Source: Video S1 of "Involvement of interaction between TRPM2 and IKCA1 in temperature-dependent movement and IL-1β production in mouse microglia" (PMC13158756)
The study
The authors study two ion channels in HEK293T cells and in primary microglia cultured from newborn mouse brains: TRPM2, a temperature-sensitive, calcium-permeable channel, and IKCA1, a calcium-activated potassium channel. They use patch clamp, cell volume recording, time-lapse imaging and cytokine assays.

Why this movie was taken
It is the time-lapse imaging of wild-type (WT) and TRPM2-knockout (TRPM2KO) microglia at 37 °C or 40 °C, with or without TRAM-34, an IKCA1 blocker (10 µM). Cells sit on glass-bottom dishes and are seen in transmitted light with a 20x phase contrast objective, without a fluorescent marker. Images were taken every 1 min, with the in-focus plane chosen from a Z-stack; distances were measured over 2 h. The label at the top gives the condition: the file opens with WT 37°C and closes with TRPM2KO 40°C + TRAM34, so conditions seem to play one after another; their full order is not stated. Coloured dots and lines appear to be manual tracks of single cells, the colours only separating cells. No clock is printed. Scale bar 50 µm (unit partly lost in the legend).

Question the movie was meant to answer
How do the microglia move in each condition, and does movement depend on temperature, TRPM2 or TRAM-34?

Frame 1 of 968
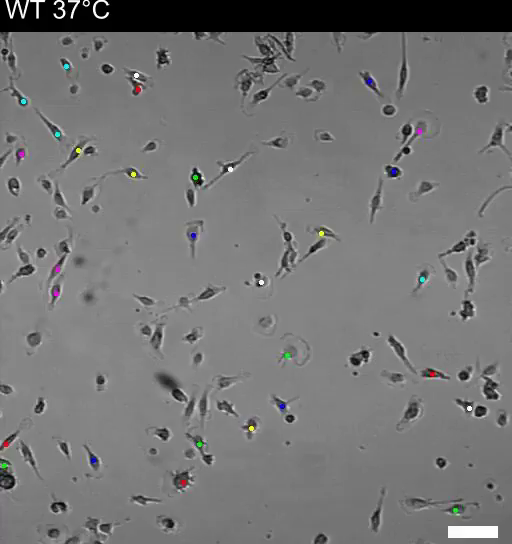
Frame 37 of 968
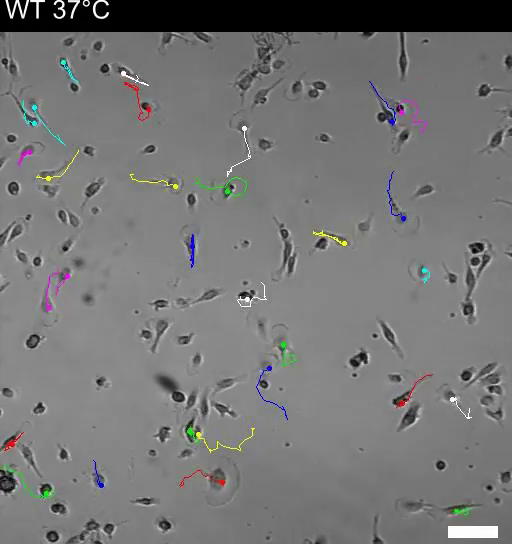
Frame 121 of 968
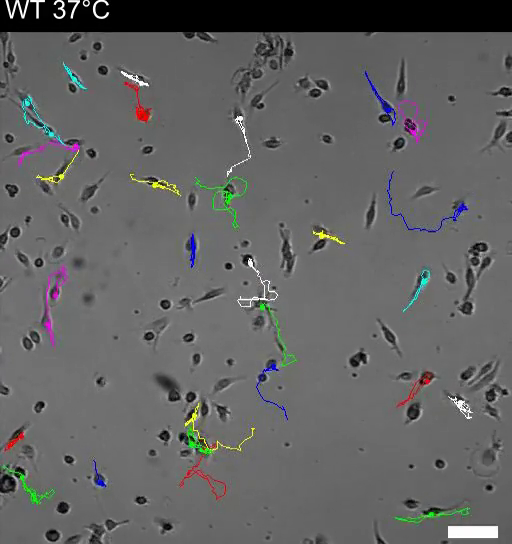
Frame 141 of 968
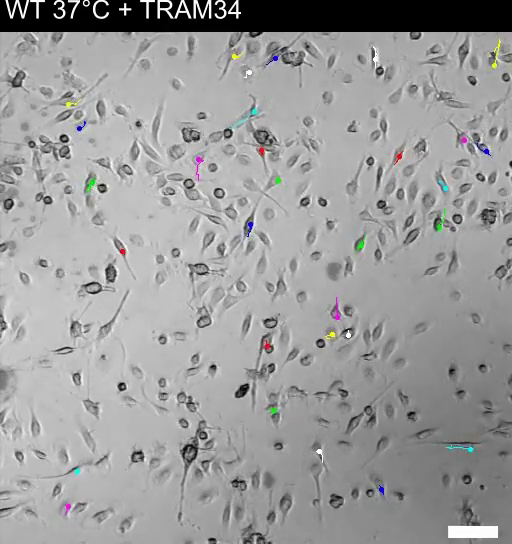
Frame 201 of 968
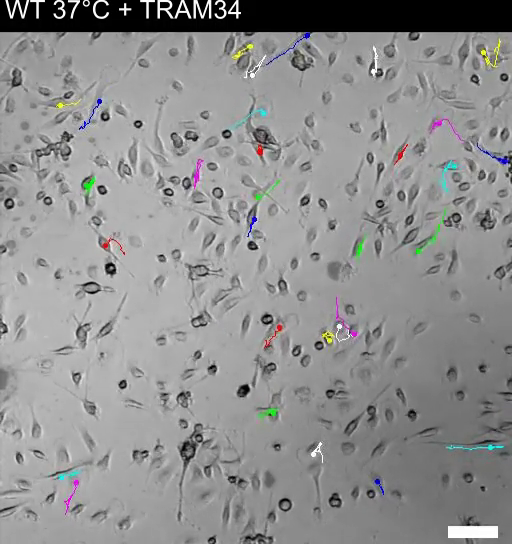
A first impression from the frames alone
TRAM-34 shortens paths by a similar factor with or without TRPM2, and heat still lengthens them by a similar factor with TRAM-34. The path averages in the summary (about 170, 260, 115 and 155 µm; with drug 95, 150, 70 and 120 µm) give drug/no-drug ratios of roughly 0.56, 0.58, 0.61 and 0.77. Heat gains are about 1.5 (WT), 1.35 (KO), 1.6 (WT with drug) and 1.7 (KO with drug). If the only chain were heat, TRPM2, calcium, then IKCA1, drug and knockout should largely overlap and the drug should blunt the heat gain. Inference: the two channels may act partly in parallel, with IKCA1 using other calcium sources and heat acting through other channels or actomyosin directly. This rests on one field per condition, with unequal cell density and selected cells.

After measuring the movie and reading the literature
Potassium-channel blocker slows microglia even without TRPM2
Blocking the potassium channel IKCA1 shortens microglial paths whether or not the heat-sensitive channel TRPM2 is present, and drugged knockout cells still move somewhat farther when warmed; the paper's own figure already plots this, although its text says the drug abolishes the heat effect.

Microglia crawl faster when warm. The authors propose one route: heat opens TRPM2, calcium enters, IKCA1 opens, the tail shrinks and the cell advances. If that were the only route, blocking IKCA1 should do little in cells lacking TRPM2 and should remove the heat response.

The limits come first. There is one field per condition, no second movie, and no test with dish as the unit; no other IKCA1 blocker was used for movement. The claim that heat gain is unchanged by the drug fails in the paper's WT replicates (1.34 falls to 1.16) and in my all-cell tracking (1.91 falls to 1.15).

I re-tracked 30 cells in each of eight clips. TRAM-34 cut paths to 0.59, 0.60 and 0.55 of control in WT at 37 °C, WT at 40 °C and knockouts at 37 °C, and weakly to 0.86 (0.67-1.13) in knockouts at 40 °C. With drug, heat lengthened paths in both genotypes: 27 of 30 cells exceeded the 37 °C median in each. The first reader's figures are thus broadly right for this movie.

Fig. 6B supplies replicates, 120 cells per group. Drug ratios are 0.74, 0.64, 0.66 and 0.79. At 37 °C, losing both (63 µm) costs more than losing either (95 or 97 µm). All-cell soma steps, which do not use the manual tracks, also show the drug slowing knockouts at both temperatures (0.65 and 0.62). A drug effect without TRPM2 is therefore the firm part.

Heat under drug is less firm. Knockouts gain 1.59 in Fig. 6B and 1.84 in the tracks, but only 1.17 (1.05-1.29) in all-cell steps, and net displacement does not rise clearly (18 of 30).

What is seen is that IKCA1 block adds to TRPM2 loss. Why is untested. Knockout cells have working IKCA1, which shrinks them when calcium is supplied. Store-operated entry can open this channel in rat microglia, and TRPM2 knockouts were already known to respond to warming. Off-target drug action remains possible.

The data are already published. The paper tests the drug in knockouts, and its Discussion raises TRPV4 and membrane potential. What it omits is a test of heat under drug or of the interaction. Its Results also assign 97.3 and 112.4 µm to drugged knockouts, while the legend gives them to drugged WT. With the legend's 63 and 100 µm, 'completely inhibited' does not hold for path length. This is a correction to an argument, not a new phenomenon.

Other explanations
1. Single chain heat-TRPM2-calcium-IKCA1 (the paper's reading). For: both manipulations slow cells; the drug blunts the WT heat gain; KO40 against KO40+TRAM ns. Against: additive loss at 37 °C; drug effect on KO soma steps at both temperatures. As the only chain: 10%.

2. TRAM-34 at 10 µM slows any cell by an off-target or toxic action. For: no IKCA1 knockout or second blocker for movement. Against: TRPM2 currents unaffected. My search found nothing relevant either way. Could supply part of the KO effect: 30%, not exclusive.

3. Dish, density and selection effects. 135 to 304 detected objects per frame across clips; about 30 chosen cells per dish, pooled as n. Could produce the three-way pattern: 45%; under 10% for the presence of a drug effect in KO.

4. Hand-click jitter adds to every path and pulls ratios toward 1: KO37+TRAM cells have 70 µm paths and about 5 µm net movement. This may explain why KO40 looks drug-resistant in path length (0.86) but not in 10-min smoothed path (0.52), maximum distance (0.44) or all-cell steps (0.62). Likely contributor: 50%. The KO+TRAM heat gain survives smoothing (1.95; 28 of 30) but is small in all-cell steps (1.17).

5. General thermal acceleration of actomyosin: compatible with heat gain under drug; untested.

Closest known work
Nearest: PMC13158756 (source, opened): the same eight groups plotted. Left as new: only the missing contrasts (heat under drug, interaction) and the text-legend mismatch.

PMC8092382 (passages opened): same group and assay; TRPM2-KO microglia go from 177.7 to 215.4 µm between 37 and 40 °C, TRPV4-KO only from 186.4 to 196.8. Already shows heat acting without TRPM2; no IKCA1 blocker in the passages read.

PMC3631179 (passages opened): in a rat microglial line, CRAC/Orai1 calcium opens KCa3.1 (IKCA1) and TRAM-34 reduces calcium entry; in primary rat microglia TRAM-34 cuts UTP-stimulated transmigration by 55%. A TRPM2-independent calcium source; no heat, no TRPM2 knockout.

PMC4077126 (passages opened): KCa3.1 current is small in unstimulated rat microglia and rises with IL-4.

PMC5609593 (passages opened): TRPV4 and KCa3.1 cooperate in airway smooth muscle; different cell and readout.

PMC8393965 (listing only): TRPM2 activation opens K channels in melanoma cells, one senicapoc-sensitive.

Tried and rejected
A whole-path (Viterbi) dot tracker swapped same-colour cells (flat traces >80 µm from start); the local tracker of a check was used. False white starts of a check (39 and 36 tracks) were removed in a check. Steps >10 µm per 2 min remain and may be tracker slips or hand-click jumps. First-hour paths exceed second-hour paths in all clips, but all-cell steps decline mainly in undrugged WT, so tracker stickiness on overlaid lines may contribute; not pursued. Return to start under drug (WT40+TRAM net 11 µm for 142 µm path) is one field and was not pursued. Fig. 6B dots were not digitised; the image was not available to the script. Withdrawn from my first version: that drugged knockouts keep a 'full' heat response; a check does not support it for all cells.

